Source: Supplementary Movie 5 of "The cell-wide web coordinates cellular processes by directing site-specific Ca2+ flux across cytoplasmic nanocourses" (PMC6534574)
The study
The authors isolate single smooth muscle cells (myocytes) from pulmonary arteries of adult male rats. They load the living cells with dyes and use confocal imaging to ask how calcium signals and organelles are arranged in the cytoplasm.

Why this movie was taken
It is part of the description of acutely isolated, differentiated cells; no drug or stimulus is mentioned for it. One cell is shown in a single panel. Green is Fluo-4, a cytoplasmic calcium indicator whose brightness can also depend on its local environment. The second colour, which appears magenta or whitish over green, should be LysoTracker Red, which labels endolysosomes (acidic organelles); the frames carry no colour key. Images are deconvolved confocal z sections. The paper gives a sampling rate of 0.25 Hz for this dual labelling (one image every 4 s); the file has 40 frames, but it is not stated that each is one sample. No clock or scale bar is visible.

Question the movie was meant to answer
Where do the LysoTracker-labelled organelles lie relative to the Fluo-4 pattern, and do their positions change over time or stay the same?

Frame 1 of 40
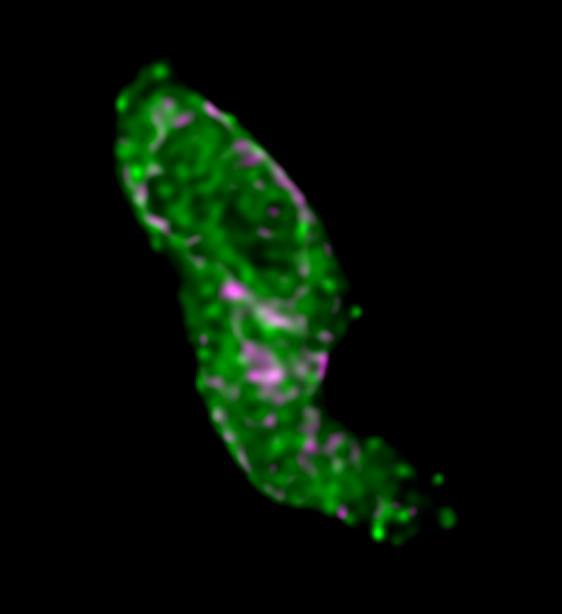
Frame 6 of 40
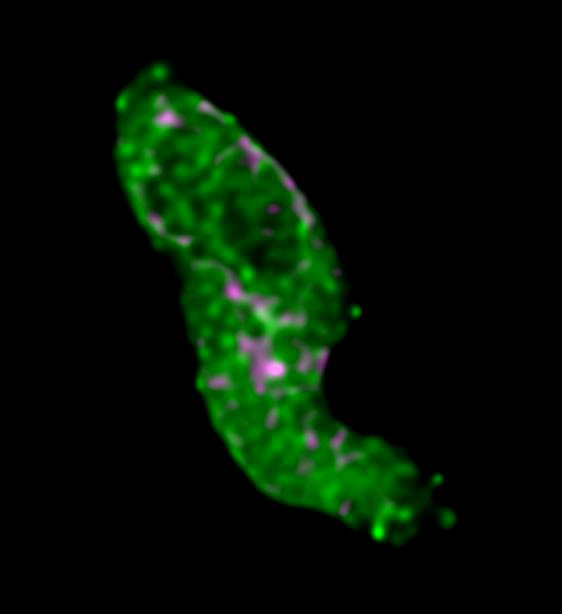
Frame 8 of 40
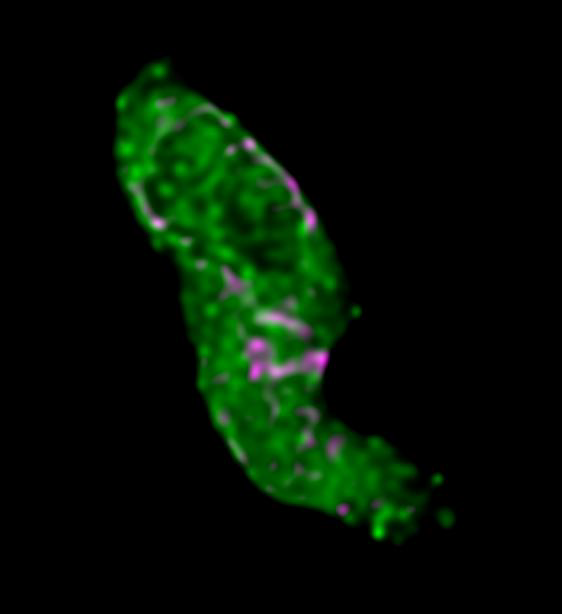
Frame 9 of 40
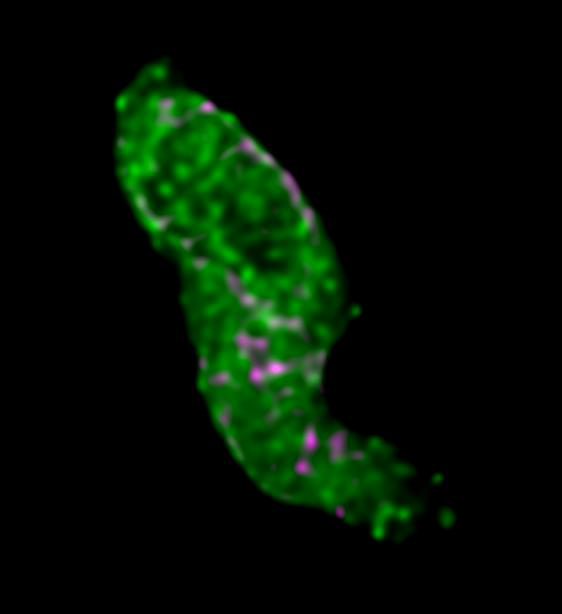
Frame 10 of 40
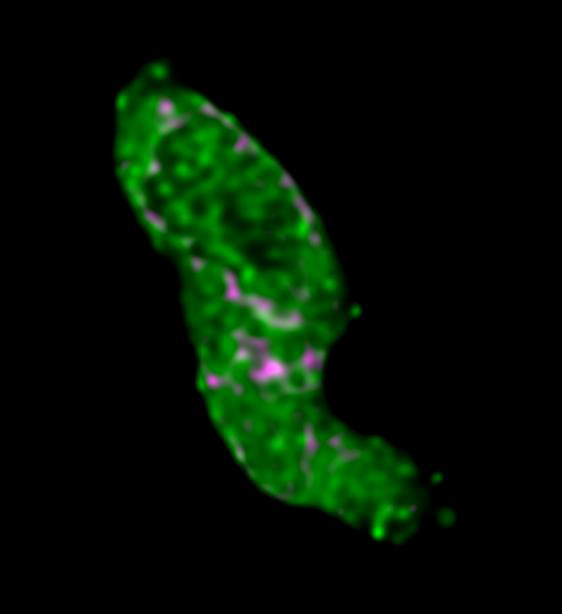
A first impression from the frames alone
Endolysosomes intermittently wrap one fixed unlabelled body, most completely late in the movie. Seen: one small space stays dim in Fluo-4 at the same place. LysoTracker forms only partial arcs around it in early frames (1, 13), but encloses it more completely in frames 28, 31, 36, 37 and 40. The outline is round in 36-37 and elongated in 40. Known: LysoTracker fills acidic lumens, so a labelled ring is more likely several organelles or tubules around something than the membrane of one vacuole. Inference: they may bend around or engage a dye-excluding organelle such as a mitochondrion, lipid droplet or non-acidic vacuole. The elongation may be true deformation or just strands passing at a different distance. A trend toward closer wrapping is tentative in one cell.

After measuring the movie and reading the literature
Lysosomes border, but rarely enclose, one fixed gap
In one artery muscle cell a small dye-poor spot stays in place and free of acidic organelles through all 40 frames, while the organelles beside it join into a ring only in scattered frames, early and late, so progressive wrapping is not shown.

What the gap holds, and whether organelles surround it in depth, cannot be tested here: no second label, one plane, one cell. Everything about mechanism is inference.

The cell keeps its acidic organelles in a dense group below the nucleus. Between the slanting upper strand and central mass is a small place poor in Fluo-4 and almost free of LysoTracker. The first reader was right about it. It is dim in 40 of 40 frames, its minimum moves by only 1-2 pixels, and it is locally the deepest of 30 cytoplasmic minima. LysoTracker occupies its centre about 1% of the time, against 54% of its surroundings. In absolute brightness it is only at the 12th percentile.

Progressive wrapping was not shown. Coverage rises from early to late in all 24 settings tested, but significantly in none (p 0.115-0.42). A closed ring at low threshold appears in 7 of 40 frames, four early and three late; with a threshold scaled to each frame it appears in 12, six early and six late. Against this reading, the two closures at a stricter threshold, frames 28 and 37, are both late. No ring closes at intensity 40. Frames 31 and 40 close only for some thresholds or seeds, and 36 never closed.

The control is weak but informative. Of three other voids beside the cluster, one at (298,380) is also ringed, in 5 of 40 frames. The target closes more often than each control, though it is also surrounded by more LysoTracker. Some special association therefore cannot be excluded.

The reported elongation belongs to the space between strands. That void is long in frame 40 and already in frame 13, while the Fluo-4 dip in frame 40 remains compact. The dip is close to the stated resolution, so its shape says little.

The simplest reading is a stable dye-poor gap, perhaps a real organelle, passively bordered by a crowded cluster whose strands vary locally. Late rings may catch the eye because green fades while the border's LysoTracker-to-Fluo-4 ratio rises. Fixed dim Fluo-4 spots also occur in Movie 1, where 25 of 32 persist, and one was followed in Movie 6.

Fig. 2g and the passages examined mention no ring; the review file describes static clusters. The nearest paper, PMC4126599, shows lysosomes crowded near the nucleus beside SR, with other organelles in the same fields, in this cell type. What remains new is one live example of a clear gap with intermittent borders.

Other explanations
1. A real dye-excluding, non-acidic body (mitochondrion, lipid droplet, endosome, Golgi or SR element) passively bordered. For: fixed 40/40 frames, deepest of 30 cytoplasmic minima. Not discriminated: no second label; mitochondria are static in this study. About 50%; it overlaps with the best explanation, which concerns the strands rather than the contents.
2. Active or progressive wrapping of that body. For: coverage up in 24/24 settings, both intensity-30 closures late, more closures than 3 controls. Against: 0/24 significant; low-threshold closures balanced; brief; another void also ringed. About 8%.
3. The dim spot is a deconvolution moat. For: size near resolution, 2D deconvolution, modest absolute dimness. Against: 40/40 persistence; detrended centre and ring green do not anticorrelate (r=+0.29, p=0.06). Raw images are not available. About 15%.
4. One vacuole with a labelled membrane. Against: border pieces continue as strands away from the gap and vary independently in place. About 3%.
5. True elongation of the body in frame 40. Against: Fluo-4 dip AR 1.2 there; same void shape in frame 13. About 3%.

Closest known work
Nearest: PMC4126599 (opened at passages), EM of rat pulmonary artery smooth muscle: lysosomes about 180 nm in radius cluster near the nucleus, beside SR, with Golgi, mitochondria and a multivesicular body in the same fields. Same cell type and crowding; fixed tissue, so no time course. Left as new: only a description of one gap staying clear while LysoTracker edges join around it in some frames, in one live cell.
PMC6534574 (source, opened): mobile and clustered endolysosomes; no bordered gap mentioned.
PMC5670236 (opened): SIM of U2OS cells; lysosomes adhere to or are trapped among labelled mitochondria. Same theme; here the gap is unidentified.
PMC11913445 (opened at passages): oocyte endolysosomal spheres up to 7-8 µm; not a match.
Five searches gave no title or opening describing intermittent LysoTracker rings round a fixed gap in arterial myocytes; limited search.

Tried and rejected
Coverage trend, 24 settings: all upward, none significant. Closed-ring test: balanced at low thresholds, only 2 late frames at intensity 30, none at 40; seed-sensitive. Control voids: only 3 were comparable, so the control is weak, and the target exceeded each. Selection of this gap after viewing was not corrected for. Fluo-4 shape fit: areas 82-422 px, unstable. Deconvolution undershoot: no anticorrelation. Repeated frames: none, successive differences 1.86-2.58. Movie 6 MitoTracker coverage rises late only as dye bleaches and the threshold falls; not used. My first draft stated that frame 31 was open at every threshold and that frame 40 enclosed only an adjoining void; the seed test in a check showed this was too strong, and it is corrected here.

